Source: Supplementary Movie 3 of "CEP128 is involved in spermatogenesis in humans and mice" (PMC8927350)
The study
The authors ask whether CEP128, a subdistal appendage protein of the mother centriole, and a human missense variant of it (c.665G>A, p.R222Q) matter for sperm. They made Cep128 knock-out mice and knock-in mice carrying the orthologous variant by CRISPR-Cas9, and examined their testes and sperm.

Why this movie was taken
It is one of four recordings of epididymal sperm that go with computer-assisted sperm analysis; the others show wild-type, homozygous knock-out and heterozygous knock-in mice. This one shows sperm from a homozygous knock-in male, loaded onto a chamber slide and recorded under a phase-contrast microscope. It is a single greyscale panel with no fluorescent marker; cells and other particles appear bright on a dark background. No clock, scale bar or label is visible in the frames supplied, and the frame interval and magnification are not stated. The movie was identified from the caption and file order.

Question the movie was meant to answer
What are the number, shape and movement of epididymal sperm from homozygous knock-in males?

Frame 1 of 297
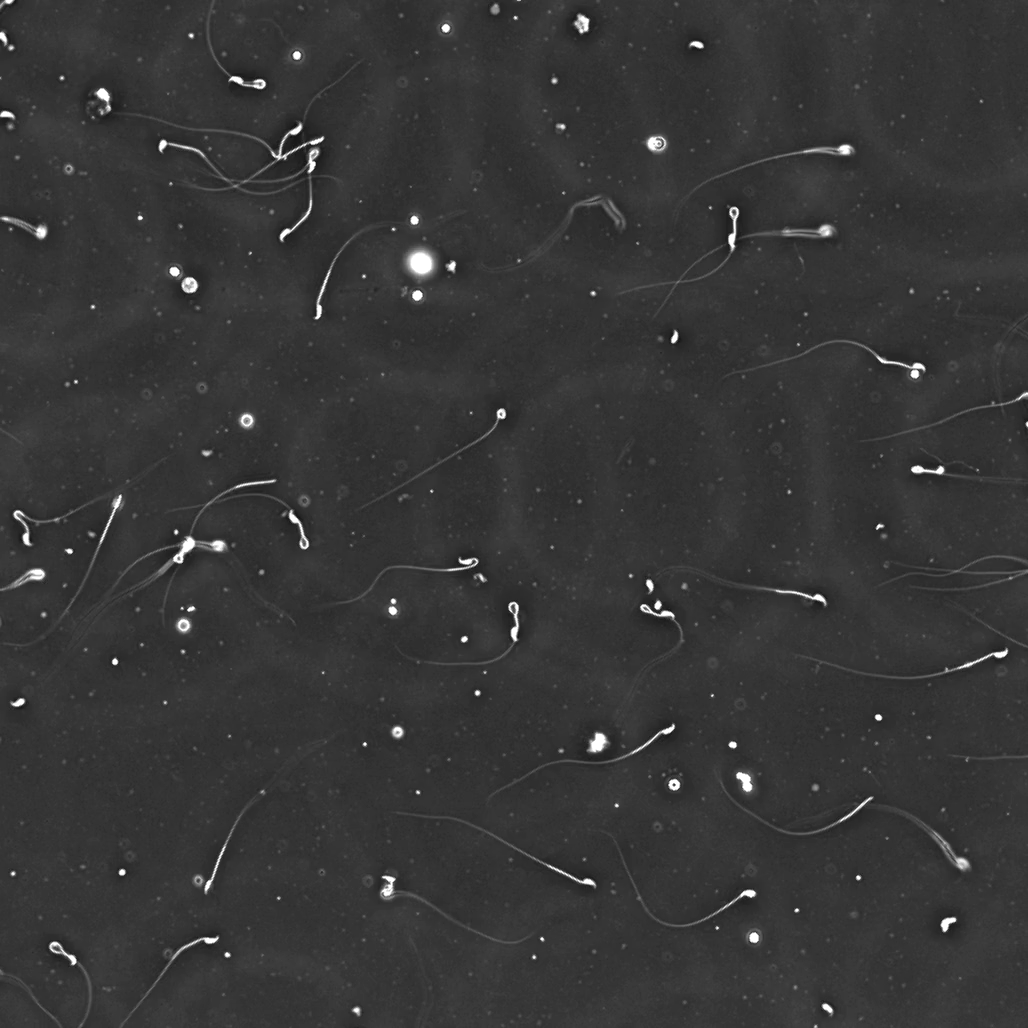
These are mature sperm from the epididymis of a male homozygous for the Cep128 missense variant. A normal mouse sperm has a hook-shaped head, a midpiece wrapped in mitochondria and a long, tapering principal piece. Dynein motors slide the microtubule doublets of the axoneme, and the resulting bending waves push the cell forward. That axoneme is built from a centriole in the spermatid. CEP128 sits on the subdistal appendages of the mother centriole, so the question is whether the altered protein compromises sperm production, flagellar architecture or beating.

Several dozen sperm share the field, so this male does make sperm with long flagella, though one field cannot say whether the number is reduced. Their form is mixed. Some have a hooked head on an extended midpiece, but about ten are hairpins: the flagellum turns back through a small loop at about one midpiece length from the head, so it folds near the midpiece–principal piece junction and the head lies against the start of the principal piece. Such hairpins could reflect a weak junction, but swelling also makes them, since dilute medium induces the same fold in normal mouse sperm [PMC5095606]. Small comma-shaped bodies without visible tails are probably detached heads, and at least two flagella end bluntly with no head, so some sperm may have lost their heads. The round bodies may be shed germ cells or droplets. A single frame cannot show which flagella beat.

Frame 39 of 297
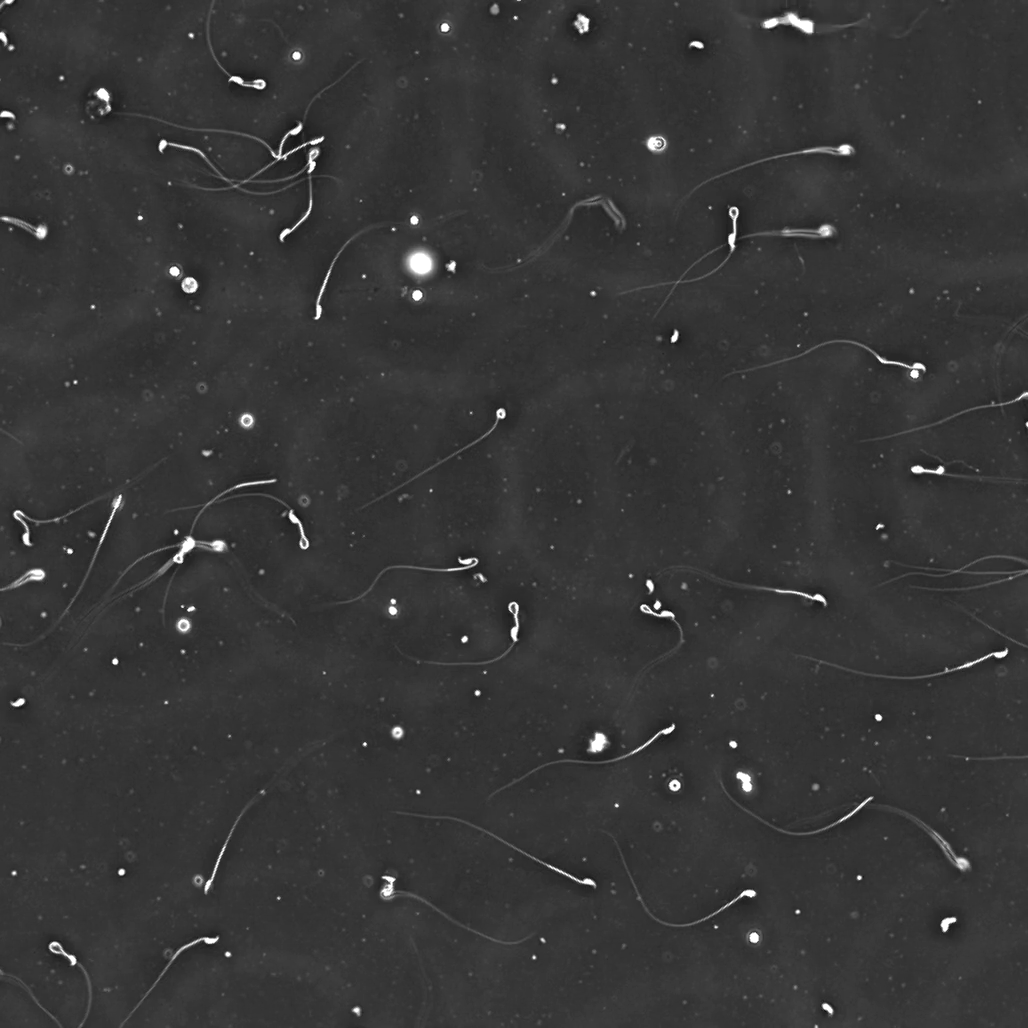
Nearly every sperm here is immotile. Across this interval both the straight and the hairpin-folded cells hold their bends, and even the thin distal flagella keep the same curves. A live sperm stuck to the glass by its head would usually still whip its tail, so adhesion alone does not explain the stillness. More likely these axonemes are not producing bending waves, whether because dynein-driven sliding is impaired, the axoneme is malformed, ATP is lacking or the cells are dead; phase contrast cannot separate these. The folds persist, so they are stable shapes and not phases of a beat.

One exception swims in past the upper edge from about frame 14: a bright, kinked cell, or perhaps two cells stuck together. Its trailing tail is already beating, passing repeatedly between sloping, dipped and turned-up shapes within a few frames, while the front rocks. Its neighbours and loose particles stay put, so the slow advance is self-propulsion driven by a working axoneme and not a current. A second faint thread shows at the opposite end of the front, which makes a pair worth considering.

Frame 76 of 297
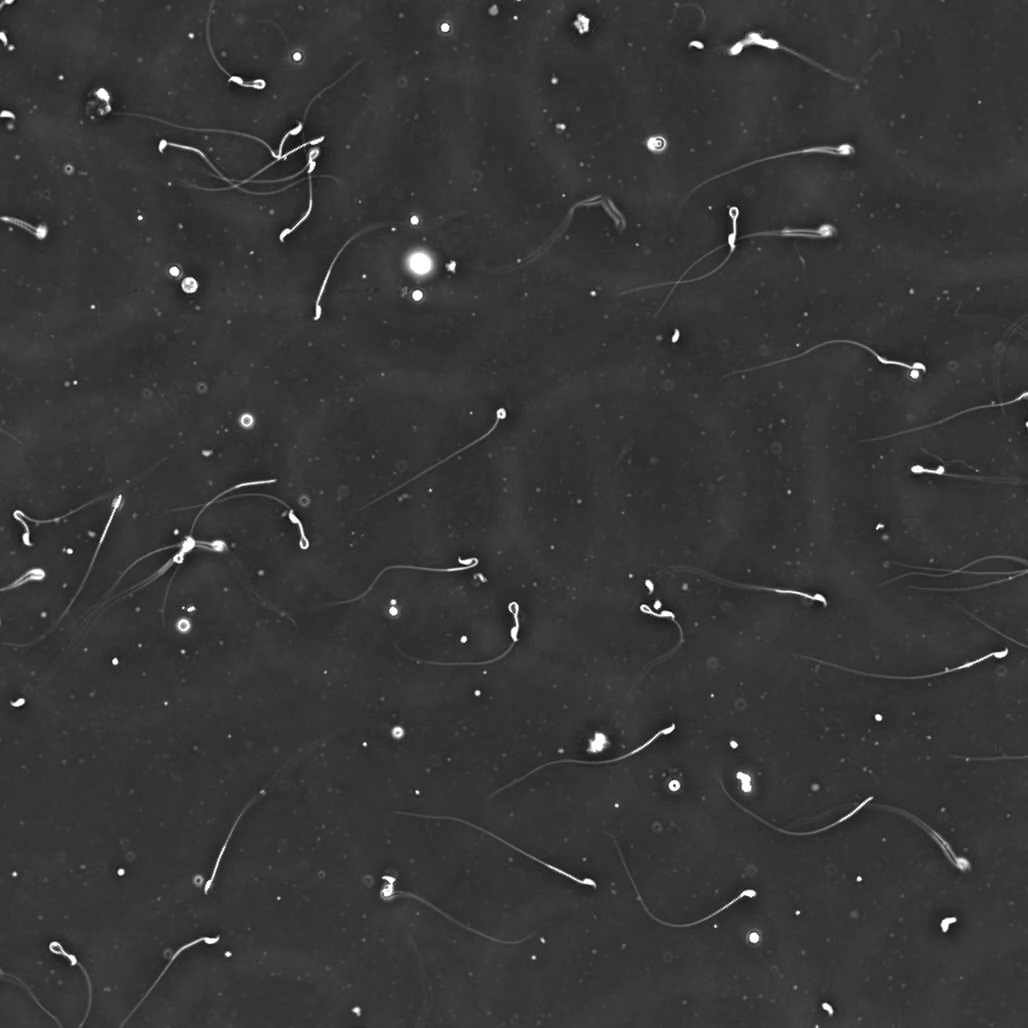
The motile cell near the upper edge is driving itself, and it probably has a flagellum at each end. Its bright, kinked front moves by a little less than its own length while the comma-shaped body just ahead and the attached sperm nearby stay where they were. The front rocks through several cycles on the way, and the trailing tail swings with it, so dynein is bending this axoneme rhythmically and passive drift can be set aside. Beyond the comma-shaped body a faint arc curves away from the leading end of the front; it travels with the cell, as a second flagellum would. Two sperm stuck together with tails pointing apart would push against each other, and a kinked front adds drag, so either may explain the poor progress. With no frame interval, its speed cannot be given.

The other sperm still show no beat, and none of the hairpins opens. The immotility is thus sustained, though its cause remains unresolved.

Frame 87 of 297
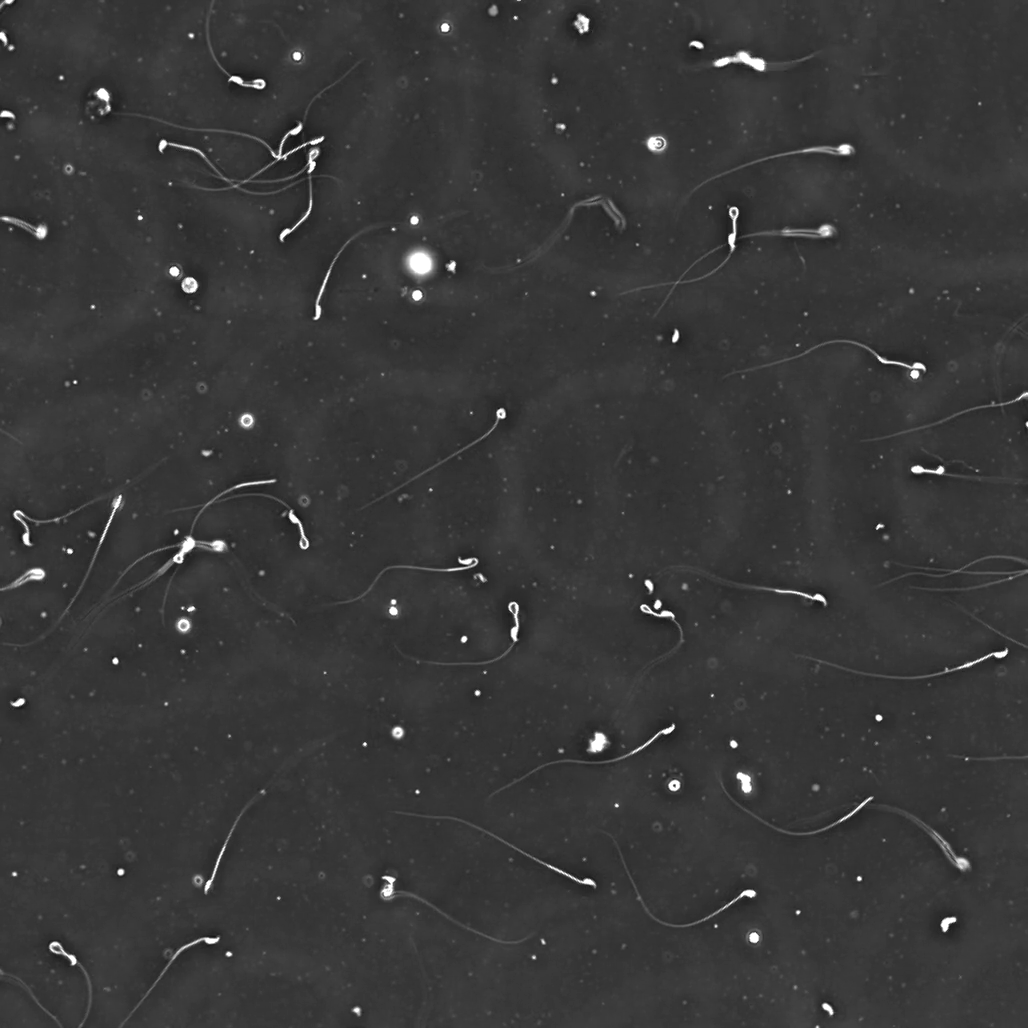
The motile cell completes about two beats, its trailing tail sloping to one side and then curving toward the other. Reversal of curvature is what alternating dynein activity on opposite sides of an axoneme would produce. The thrust is poorly directed, however. The kinked front shifts by only about a third of its length, more sideways than forward, and it rocks as it goes, slipping past the comma-shaped body, which stays in place.

The thread ahead of the front also bends: from an arc it drops to the other side of the comma-shaped body and then curves up again, changing shape within a few frames. That is the behaviour of a second beating flagellum and favours two sperm stuck together, although one sperm with two tails is not excluded.

The other sperm show no beat, and their straight or hairpin shapes are unchanged, so this mover remains the exception.

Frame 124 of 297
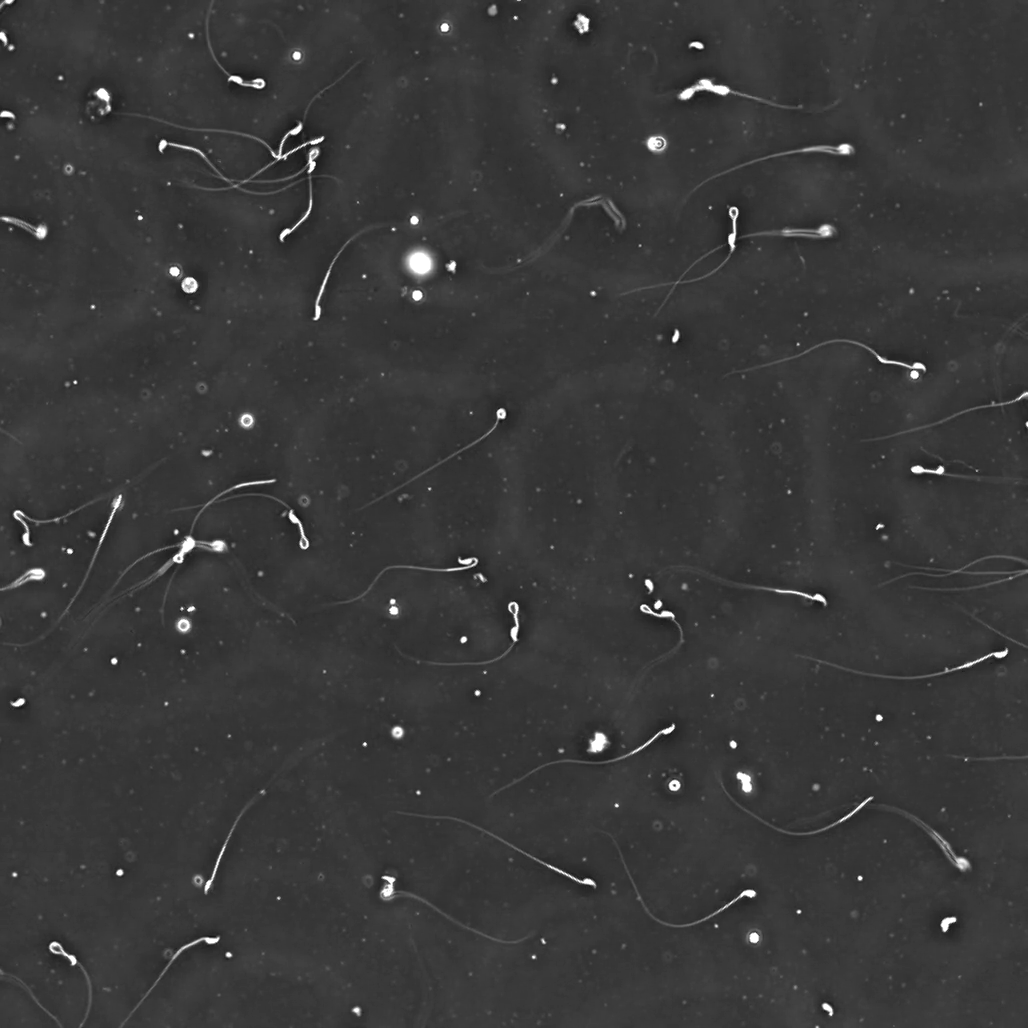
The motile cell keeps beating but still converts little of the beat into progress. Over about seven cycles its front advances by a little under its own length, obliquely and well to the side of the tail's original line. The trailing flagellum repeatedly dips near the front and turns up distally, so bends of opposite sense lie along it at once, as in a travelling wave. Dynein-driven bending therefore persists in the principal piece, while the stiff, kinked front is carried along as a load.

The thread at the leading end forms a continuous second flagellum: it leaves the front almost level and ends in a hook or arc, and the hook forms and unrolls as the front rocks. Two joined sperm, each with its own beating tail, are now the likeliest reading, and their thrusts would partly oppose each other.

The surrounding sperm remain motionless and their hairpins stay closed, so the near-total immotility continues.

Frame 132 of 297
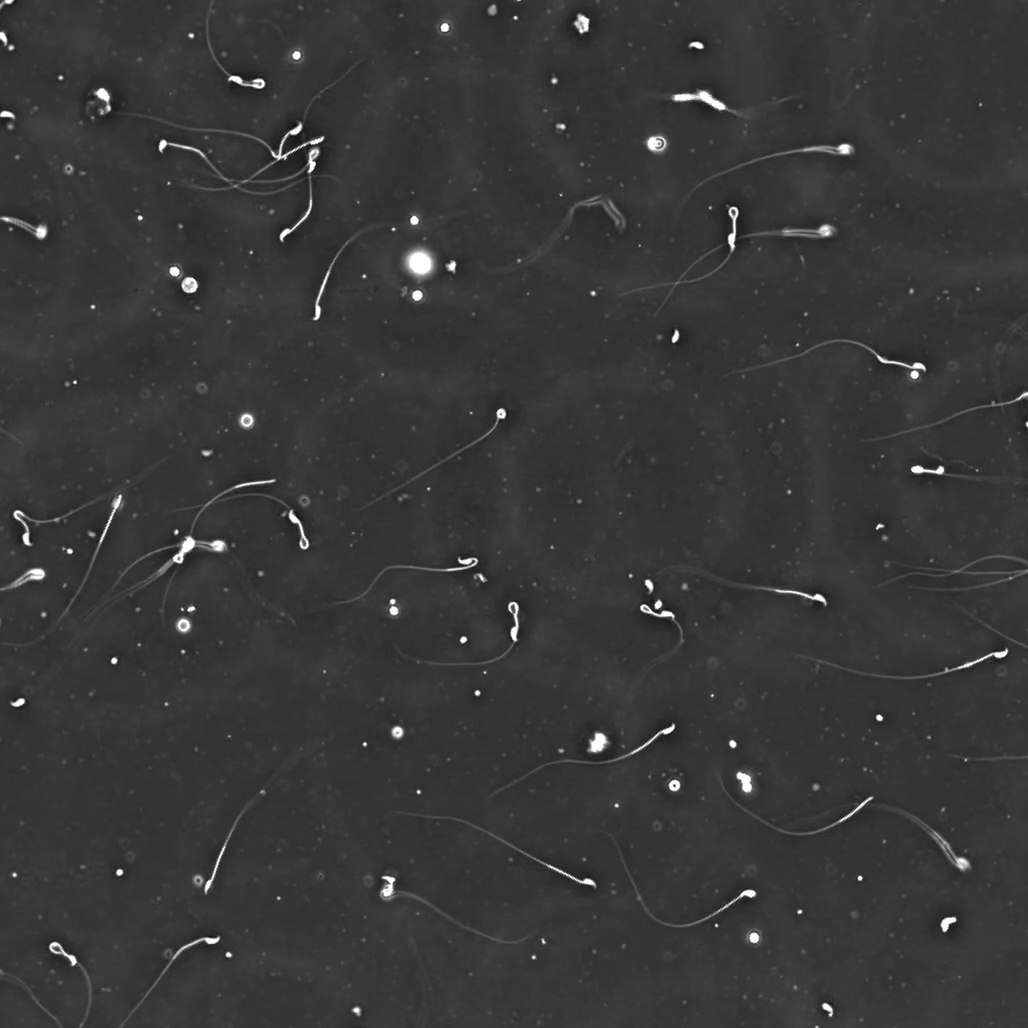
The motile pair goes through more than one beat with almost no net progress. Its kinked front tips toward the trailing-tail side, swings back, then tips again, and ends only a small fraction of its length ahead. The two arms of the front turn together at nearly the same angle, so this part behaves as a stiff load rocked by the flagella. The trailing tail, which sloped away from the front, now dips and then turns back up toward its tip. This fits continuing dynein-driven bending, with the thrust spent mostly on rocking. The short interval also limits how far the cells could travel.

The leading flagellum runs out nearly level from the front and ends in a faint hook, so it still carries a bend near its tip. Beating at both ends is what would rock the shared front without moving it far.

The other sperm and their hairpins remain unchanged, so beating is still confined to this pair.

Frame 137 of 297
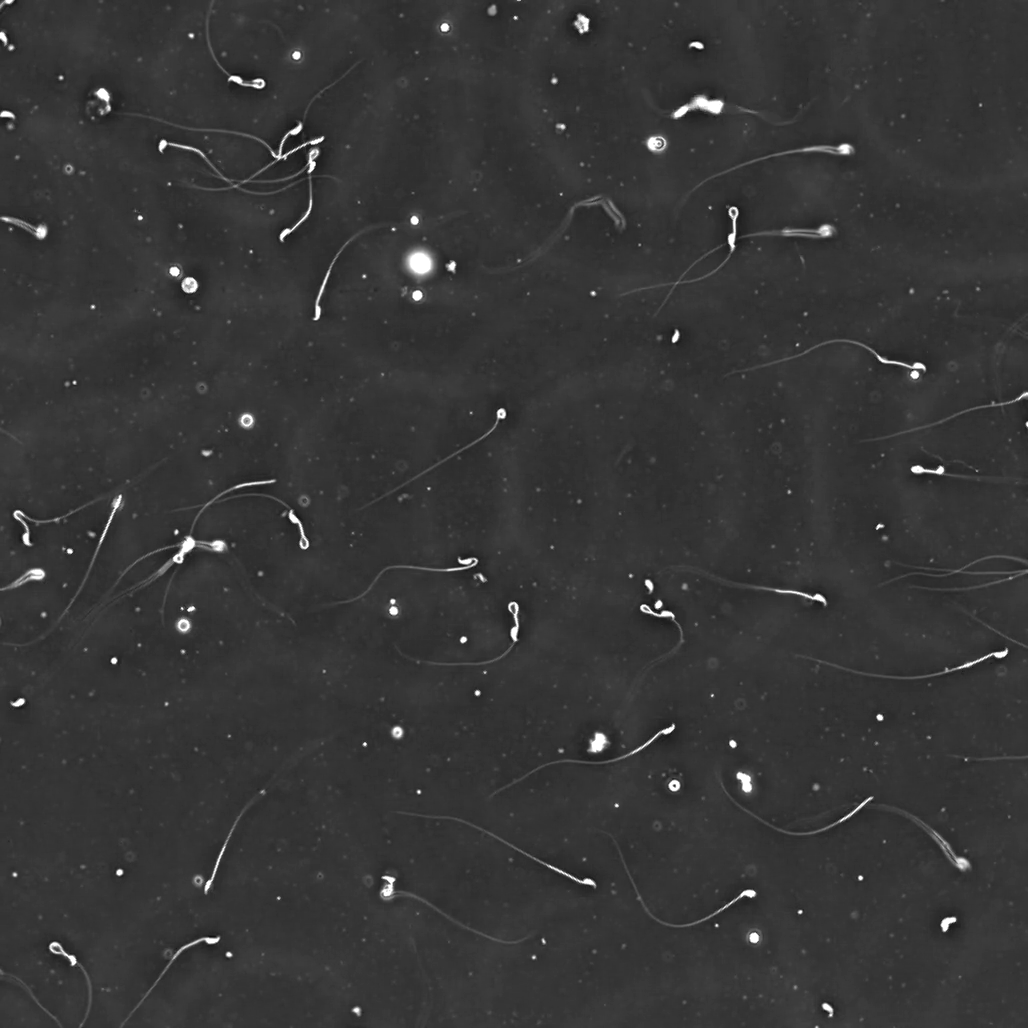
The motile pair rocks through a single swing, pivoting almost in place. The leading end of its front tips down while the trailing end rises, and the kink between the two arms stays about the same, so the front still behaves as a stiff load. The trailing tail gives clear evidence of a travelling wave: its trough, at first close to the front, appears progressively farther out until only the distal part turns up. That pattern fits dynein-driven bending passed from base to tip, so the principal-piece axoneme probably can propagate a wave but cannot turn it into progress.

The leading flagellum bends within the same few frames: it rises into a hook, flattens to nearly level and begins to curve up again. A rigid extension would only have tipped down with the front, so this flagellum bends actively too. That supports two joined sperm with opposing thrusts.

The other sperm remain still, with their folds unchanged.

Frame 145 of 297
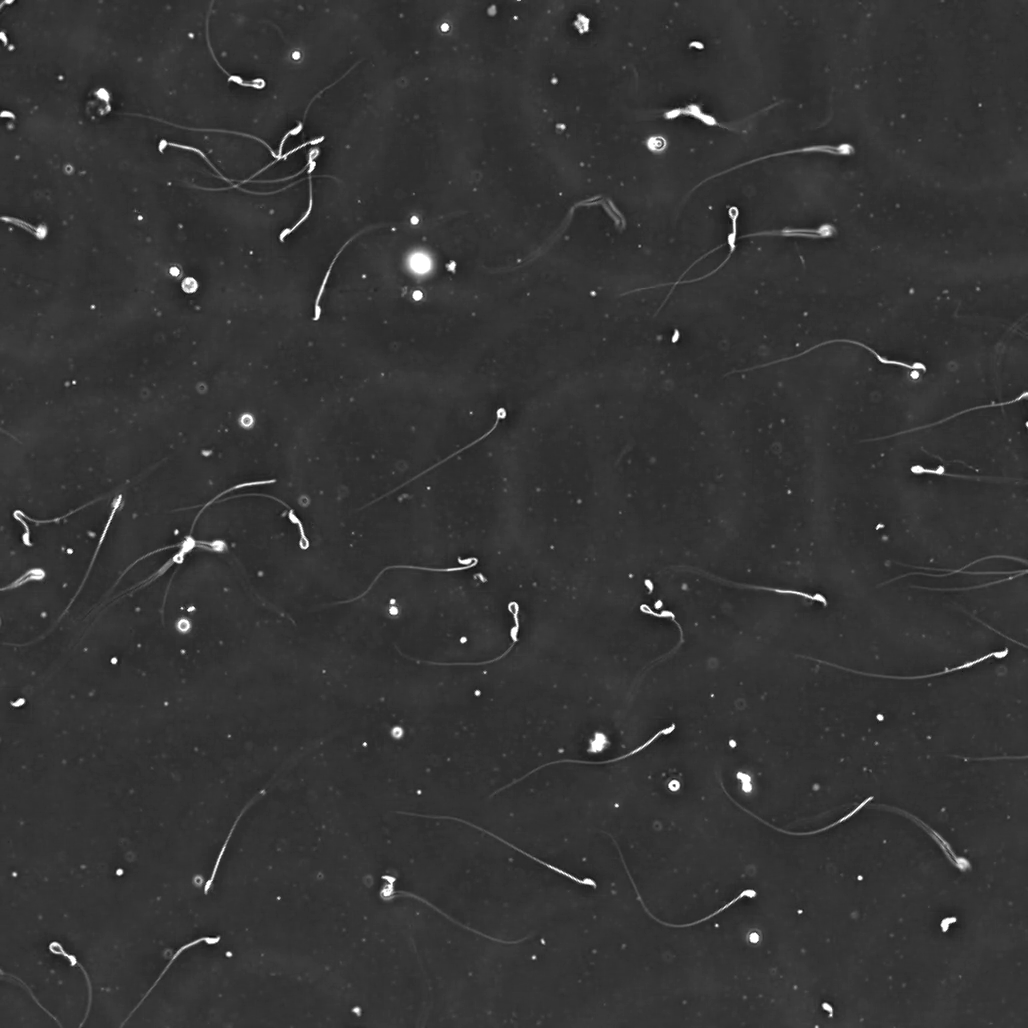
The motile pair is beating rhythmically: its front and trailing tail pass through a full cycle and return to nearly the same poses within about five or six frames. The front tips toward the trailing-tail side, swings back and tips again, while the tail slopes down, turns up distally, levels and then dips close to the front. This repetition shows that the axoneme can still alternate bending between its two sides. The cycle nevertheless moves the front only about a fifth of its own length, so the main failure here is in turning bending into thrust, with the stiff, kinked load a likely contributor.

The leading flagellum repeats on about the same rhythm: it rises into a hook, flattens and hooks again in six frames or so. Two flagella beating at a similar rate from opposite ends of one front would spend much of their thrust against each other.

The surrounding sperm and their hairpin folds remain motionless.

